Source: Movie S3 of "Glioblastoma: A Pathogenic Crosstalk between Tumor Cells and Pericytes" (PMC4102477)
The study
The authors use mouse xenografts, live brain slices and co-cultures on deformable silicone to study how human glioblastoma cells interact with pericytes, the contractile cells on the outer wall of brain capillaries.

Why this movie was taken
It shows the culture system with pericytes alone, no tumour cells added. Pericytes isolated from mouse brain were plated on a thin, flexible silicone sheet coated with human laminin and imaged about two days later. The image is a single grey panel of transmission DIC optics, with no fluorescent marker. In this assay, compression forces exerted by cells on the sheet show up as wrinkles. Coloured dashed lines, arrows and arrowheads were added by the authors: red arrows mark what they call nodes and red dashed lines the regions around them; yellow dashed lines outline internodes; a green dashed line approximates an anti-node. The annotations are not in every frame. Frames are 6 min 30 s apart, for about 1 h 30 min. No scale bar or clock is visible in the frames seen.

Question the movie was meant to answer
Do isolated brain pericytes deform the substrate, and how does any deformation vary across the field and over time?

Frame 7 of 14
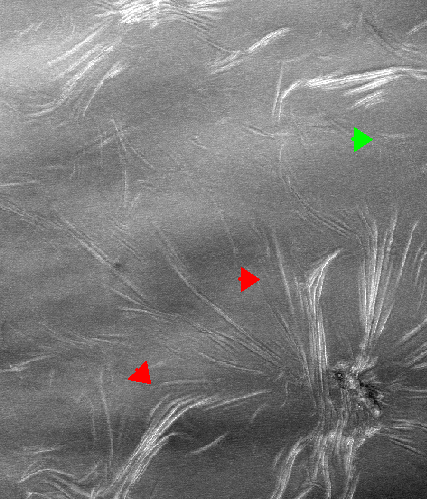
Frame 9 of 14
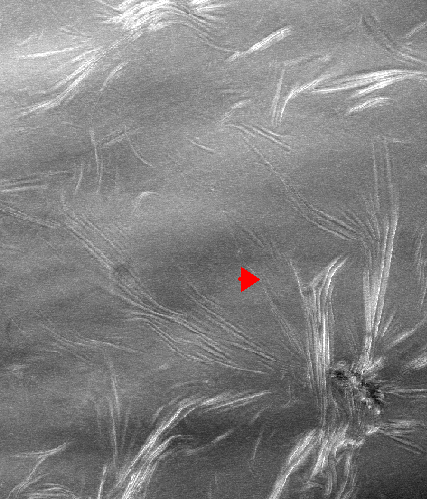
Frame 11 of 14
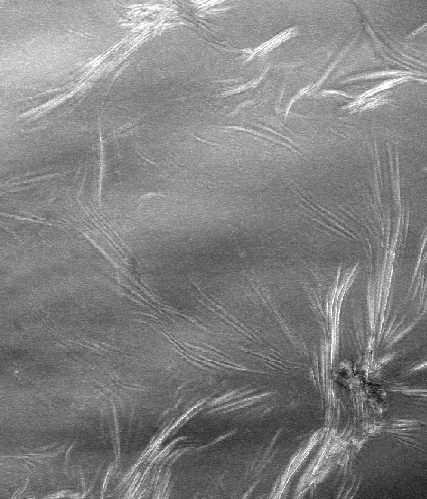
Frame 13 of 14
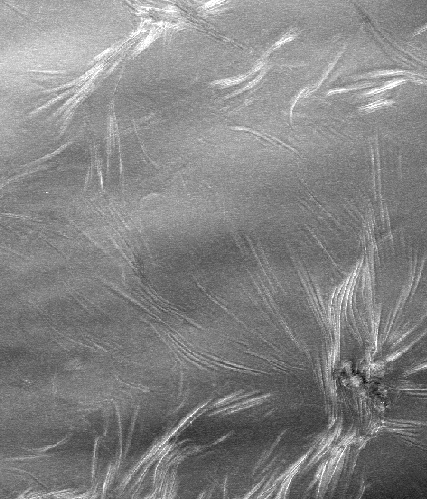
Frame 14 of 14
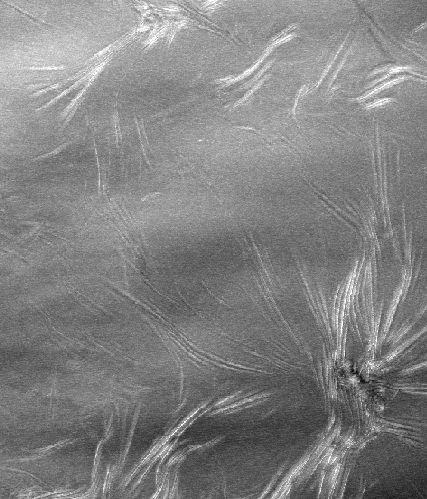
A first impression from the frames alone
A small dark focus appears where internode folds pinch together, possibly a nascent node or a weakly pulling pericyte. Seen: from frame 7 a small dark, grainy patch sits on the internode folds and lasts for several frames, becoming diffuse by frames 12-14. Fine folds narrow towards it, spread again on its far side (clearest in frames 11-12), and bend near it. By eye it may also shift slightly towards the strong core, beyond the common drift. Established: folds converge where silicone is drawn inward. Inference: a pericyte there may have begun to pull or strengthened its hold, making a weak second force centre inside a region labelled internode. This would show how nodes arise: internode cells may be recruited along strain lines laid down by a strong neighbour. Pure fold crossing, a passive adherent cell acting as a stiff inclusion, or debris could also make a dark spot.

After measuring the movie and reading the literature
A dark speck where silicone folds bend
Once, in one movie, a small dark speck appears abruptly among fine wrinkles in a sheet pulled by brain pericytes and then fades; the wrinkles bend near it but are not narrowest there, and whether it is a cell could not be tested.

Not tested, and not testable here: whether a cell is present. There is no marker, cell-free sheet, focal series or second pericyte-only movie. Everything below rests on one event in one movie.

Brain pericytes on thin silicone pull the sheet into folds that fan out from strong centres the authors call nodes. The first reader saw a dark spot between nodes and asked whether a new node was starting.

The spot is real. It is absent in frame 5, faint in frame 6, 23% darker than its surroundings in frame 7, and 13% darker by frame 14. It is the darkest compact blob of the internode window in 7 of 8 frames. It is not fixed dirt, since it moves while the shading stays still. Its identity between frames 10 and 11 is uncertain.

The pinch came out against the claim. The bundle is narrowest within 15 px of the spot in 0 of 8 frames, and coreward of it in 6 of 8; the same measure found a synthetic pinch, with a shallow dip. In frames 10, 13 and 14 folds do narrow toward the spot, but they go on narrowing past it. What they do near it is bend: 8-12 degrees in frames 2-6, 17-22 in frames 7-10, then an uneven 7-18, so bend and contrast do not fade together.

The spot moves 22-25 px toward the core side, above the 90th percentile of tracked patches. The 5 nearest accepted patches move the same way, but patches a little further left move the opposite way, so shared motion is only local. A pale line beside the spot is the strongest candidate in 11 of 11 frames from frame 4 and moves with it, but it is only about 3 SD early on and lacks a control.

My best guess, about 40%, is that something thin, a flat pericyte or a flaw in the sheet, was already there and became visible when the fan rearranged. Debris (about 23%) remains open: Fig. S2O shows another speck, and although a speck in Movie S4 held its contrast in one readout, it fluctuated in another. A wrinkle domain boundary without an object (about 23%) is known in cell-free sheets. A nascent node gets about 10%; forty-five minutes cannot exclude a slow start.

The paper describes pivoting internode wrinkles and alphaSMA-rich wrinkle centres, but not this spot or node birth. What is left as new is small: one transient spot at a bend. Membrane, nuclear and paxillin labels, a cell-free sheet and hours of recording would settle it.

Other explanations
1. Debris that landed or came into focus, about 23%. For: abrupt onset; one dark speck of similar size in Fig. S2O, outside the movie crop. Against: in Movie S4 the black speck near (200,360) reads 29, 29, 31, 28, 25, 24, 28 in sampled frames 1-25, while this spot falls from 14.7 to about 7.5. Caution: a second readout of the S4 speck, with annotation filled in, swings between 14 and 31, and only 2 S4 specks were compared.
2. Fold overlap or a wrinkle domain boundary without any object, about 23%. For: folds change direction and number across an oblique line; such walls occur in cell-free sheets (PMC5520158). Against: the spot is compact and the top blob in 7 of 8 frames.
3. A pericyte beginning to pull, a nascent node, about 10%. For: bend rises to 17-22 degrees in frames 7-10; the spot's motion toward the core exceeds the 90th percentile of patches. Against: width minimum at the spot in 0 of 8 frames; contrast fades; no radiating fan seen (by eye only, not measured).
4. A rounded, passing or dying cell, about 4%. Against, by eye: no relief like the raised cells in Movie S4 and Fig. S9.

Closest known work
Nearest: PMC4102477 itself (opened), which reports drifting and pivoting internode wrinkles; left as new is only one transient dark spot at a bend. PMC5520158 (opened, passages): domain walls where wrinkle direction changes; same geometry, no cells. PMC2711623 (opened, passages): cells influence neighbours hundreds of microns away in strain-stiffening fibrin; it notes that on linear polyacrylamide the communication was limited to about 50 microns, so it supports long-range recruitment on silicone only weakly. PMC10693527 (opened, passages): only high-alphaSMA human brain pericyte types contract; no wrinkles or nodes. PMC7675981 and PMC9010416 (not opened, search abstracts only): contractility-driven nodules in mesothelioma cells; force from wrinkle images.

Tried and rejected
Noise or compression: rejected by successive frames at 4.1-6.8 robust SD. Fixed optical dirt: rejected, spot moves while broad shading stays fixed. Annotation residue: arrows masked; none overlies the spot in frames 7-14. Automatic linking of round dark blobs found core grains and Movie S4 specks but failed to link this known spot for 5 or more frames, so its negative result in S4 does not count. Core dark-pixel centroid unstable, discarded. First width measure was noisy: at the spot it even gave local maxima in frames 10, 11, 13 and 14 areas; replaced by one with a synthetic control. Spatial scale (about 1.6 um per px) is my estimate from Fig. S2O. Movie S9 opened but not viewed.

